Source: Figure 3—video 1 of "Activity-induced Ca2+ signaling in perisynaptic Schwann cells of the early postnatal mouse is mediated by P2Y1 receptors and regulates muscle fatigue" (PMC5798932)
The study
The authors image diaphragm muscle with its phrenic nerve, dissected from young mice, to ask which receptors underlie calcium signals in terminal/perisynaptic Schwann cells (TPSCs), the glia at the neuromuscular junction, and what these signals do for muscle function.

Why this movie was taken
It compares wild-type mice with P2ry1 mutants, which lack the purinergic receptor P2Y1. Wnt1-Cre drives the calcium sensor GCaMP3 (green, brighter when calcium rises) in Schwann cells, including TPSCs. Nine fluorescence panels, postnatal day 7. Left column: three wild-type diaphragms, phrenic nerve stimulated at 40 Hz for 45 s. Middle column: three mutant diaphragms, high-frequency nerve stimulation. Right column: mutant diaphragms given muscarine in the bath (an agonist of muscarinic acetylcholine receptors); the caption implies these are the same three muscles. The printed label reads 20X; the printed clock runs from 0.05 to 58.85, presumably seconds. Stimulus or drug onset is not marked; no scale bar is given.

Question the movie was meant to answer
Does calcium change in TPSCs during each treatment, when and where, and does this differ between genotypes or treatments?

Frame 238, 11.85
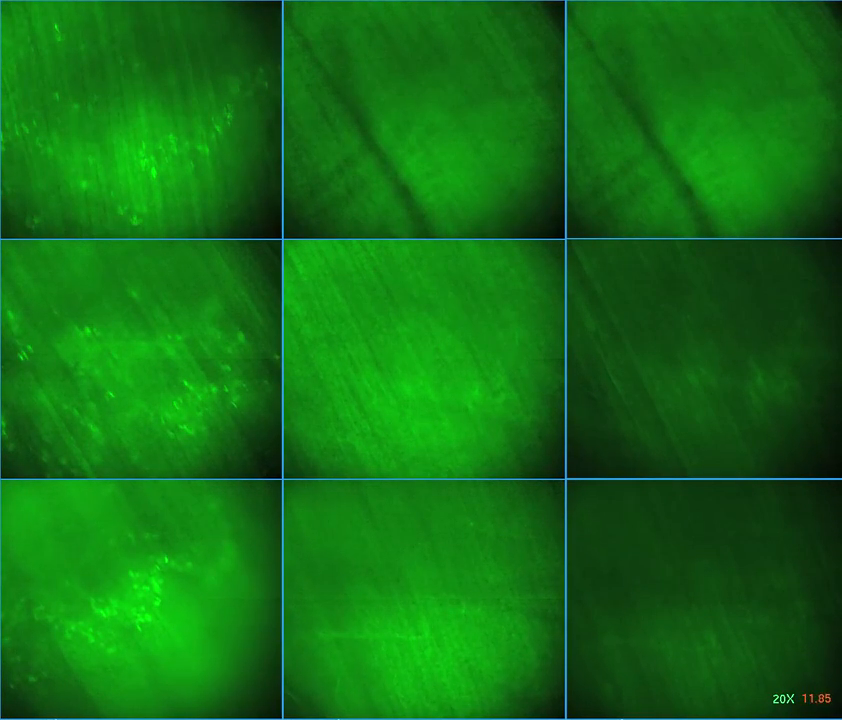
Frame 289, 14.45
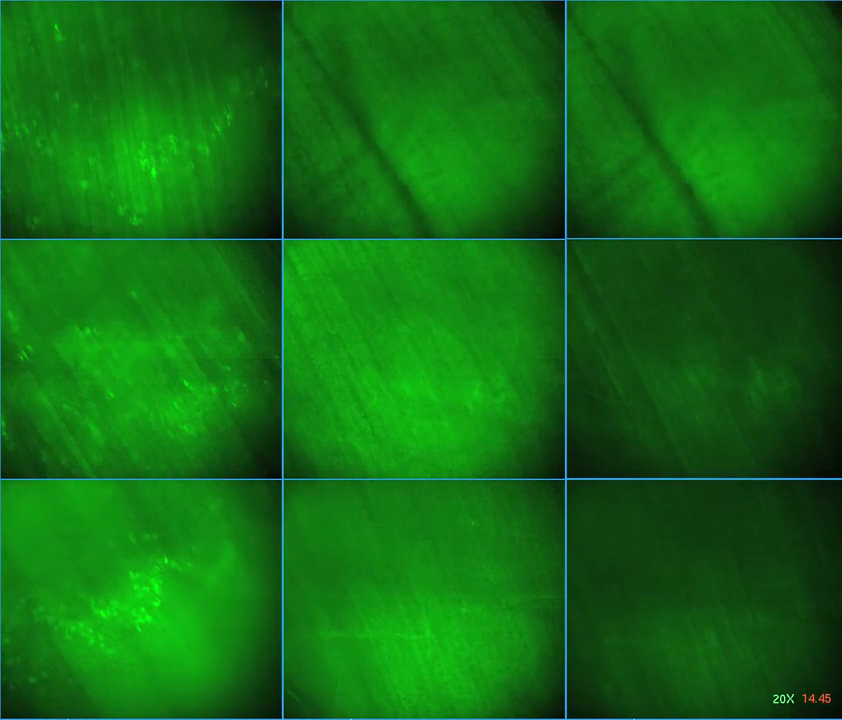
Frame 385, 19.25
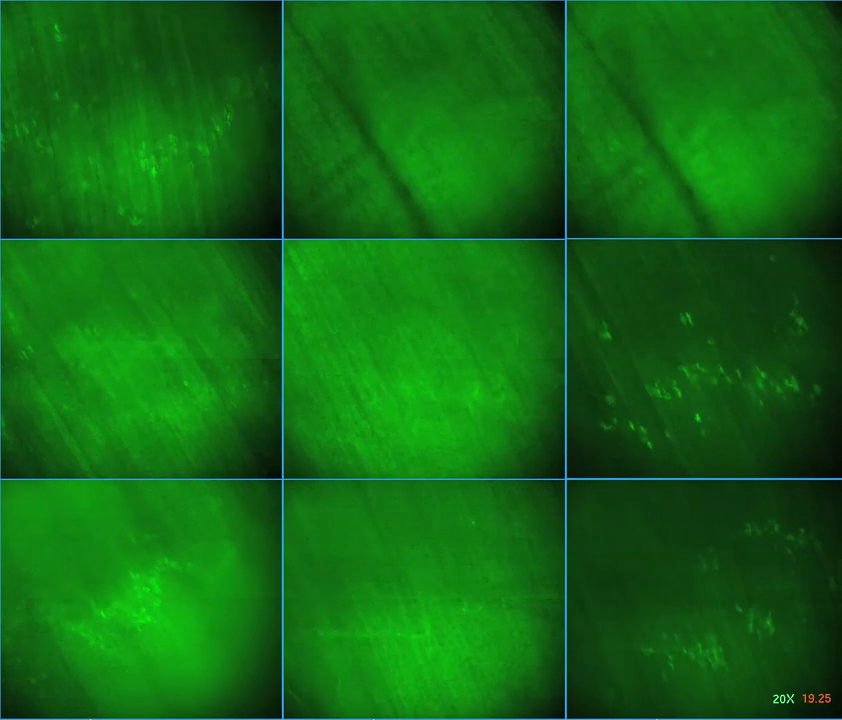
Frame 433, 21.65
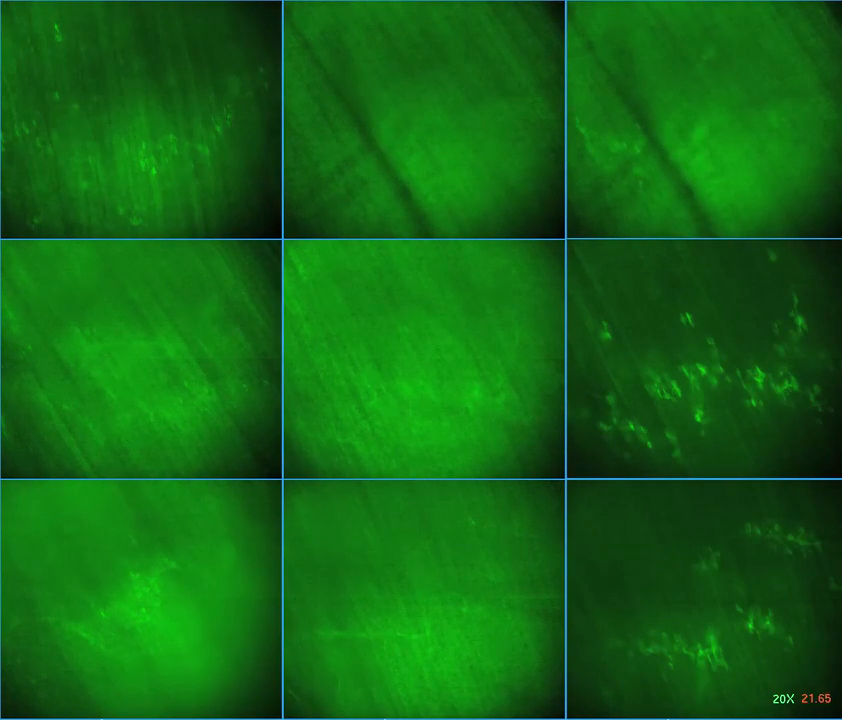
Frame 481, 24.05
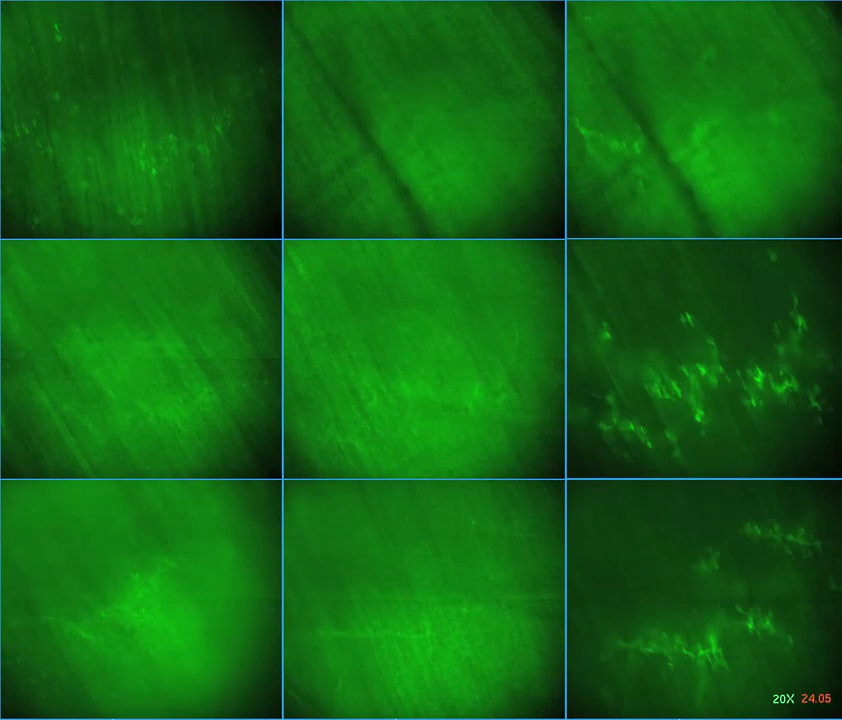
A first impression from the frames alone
Wild-type TPSC calcium adapts during continued stimulation, at different rates in different muscles. Frames: cells peak by about 11-13 on the clock, then fade in place. The middle muscle fades first, then the lower, while some upper cells stay distinct past 40. No second rise or off-response appears. Most of the fade precedes the muscle slipping back near 53.5. Bleaching cannot explain the middle muscle, whose surrounding tissue hardly dims. Inference: P2Y1 desensitization, falling ATP release, faster ADP breakdown or store depletion ends the signal, so the glia would report the onset of activity more than its duration.

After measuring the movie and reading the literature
Glial calcium fades while the nerve is driven
In three young mouse muscles, the calcium rise in glia at nerve-muscle contacts peaks within seconds and fades although nerve stimulation goes on; the source paper already measures and plots this, what ends the signal is untested, and another movie shows that the glia still follow how long the nerve is driven.

What could not be tested comes first: purine levels, receptor state and nerve output were not recorded in these muscles, so the cause of the fade is open.

What is seen is plain. When the phrenic nerve is driven at 40 Hz, terminal Schwann cells in three wild-type muscles light up and then fade during the train. By its end, 131 of 135 bright spots have lost more than half of their peak contrast; by a stricter ratio measure it is 119 of 135, with most exceptions in the upper muscle. Half of the signal goes 17.5, 5.3 and 6.7 s after the peak in the upper, middle and lower muscles. The middle muscle is the clean case: little dimming, almost no movement, no saturation, and the same course in raw intensity. The upper muscle's surroundings lose half their light, and its half-fall time moves between 14 and 47 on the clock with the correction. Its spots do persist, but its rate is uncertain.

The fade repeats in all three other movies with nerve-evoked signals. One apparent repeat is the middle muscle again (match 0.94). The same hemidiaphragm decays more slowly at 60X and in a later bout, so a rate fixed by the muscle is not shown.

I lean weakly toward falling purine drive. In one diaphragm, 20 s past the peak, 51 of 65 nerve-driven spots were below half, against 18 of 61 under bath ATP. But those 18 show adaptation under agonist, the ratio measure narrows the gap, and calcium in mutants also fades in high potassium. Receptor or cell adaptation remains a close rival.

The reader's idea that glia mark onset rather than duration fails in the one muscle where train length was varied. Responses lengthen with the train, from 4.9 s to 21.5 s. Of 55 spots still active at the end of 30 s, 51 lost more than half within 5-6 s of switch-off, against 1 of 59 in the 6 s before. In the 45 s trains of the middle and lower muscles, though, little remains to mark the end.

The source paper reports the observation: peak about 3 s after onset, 50% decay at 13.35 +/- 4.22 s, usually under 10% by train end, with traces in Figures 2C, 2E and 3E. The finding is real and already in print. A weak lead, that early spots last longest, holds in two of three muscles and fails in the third.

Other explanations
1. P2Y1 desensitization or other cell adaptation dominant (~30%). For: Gq receptor; weaker second bout (paper); 18/61 ATP spots halve in 20 s; calcium fades in high K+ in mutants. Against: 43/61 ATP spots stay above half. Untested here.
2. Store depletion dominant (~10%). For: CPA abolishes responses (paper). Against: ATP and two of three muscarine panels stay high for 25 s or more; Ca entry not excluded.
3. Conduction or terminal failure (~15%). For: many muscle APs fail during the train. Against: EPPs persist at 34%; muscle in the separate 4X run of Fig 2 video 1 relaxes only at ~52.5; force is largely held in Author response image 3. None of these are recordings from these three muscles.
4. Optical causes of the fade itself (~3%): excluded in the middle muscle; they do distort the measured rate in the upper and, less, the lower.
5. Rate as a stable trait of each muscle (~15%). Test came out against it: the same hemidiaphragm (by caption) has half-max durations of 7.2 s at 20X, then 13.6 and 21.4 s at 60X in two bouts; unsaturated spots 12.0 and 18.5 s. Magnification, region, bout order and 60X saturation (7-12%) are confounded.
Percentages for causes 1-3 and the leading explanation are judgement, not computed.

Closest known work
PMC5798932 (opened; the source) is the nearest: same cells, same stimulus, same fade, quantified and plotted. Left over: the rates of these three muscles side by side, and the counts at switch-off in the 30 s train; the paper already reports off-period drops in phasic trains.
PMC10224840 (opened at keyword passages; review): PSC calcium and purines at the NMJ; this fade was not found in those passages.
Darabid 2013, Todd 2010, Rochon 2001: not found in the searches, not read; known only from citations.

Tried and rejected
Bleaching or drift as the cause in the middle panel (rejected). The upper muscle's slow rate at face value (depends on correction). Fig 2 video 1 20X as a repeat (same recording). The 12 spots in mutant panel 3 as cells (probably motion). Stable spot duration across train lengths (no correlation). Per-spot end/peak from transferred ROIs in a check (included spots with no response; replaced by independent ROIs). The 0.1 s trace after clock 25 (drift). My first statement that ATP holds about four-fifths: true of the mean, but the median spot holds 63%. The reading of 54 as stimulus end in Fig 2 video 3: a 45 s train starting near 16 would run to about 61, past the clip, so slopes there are not used.

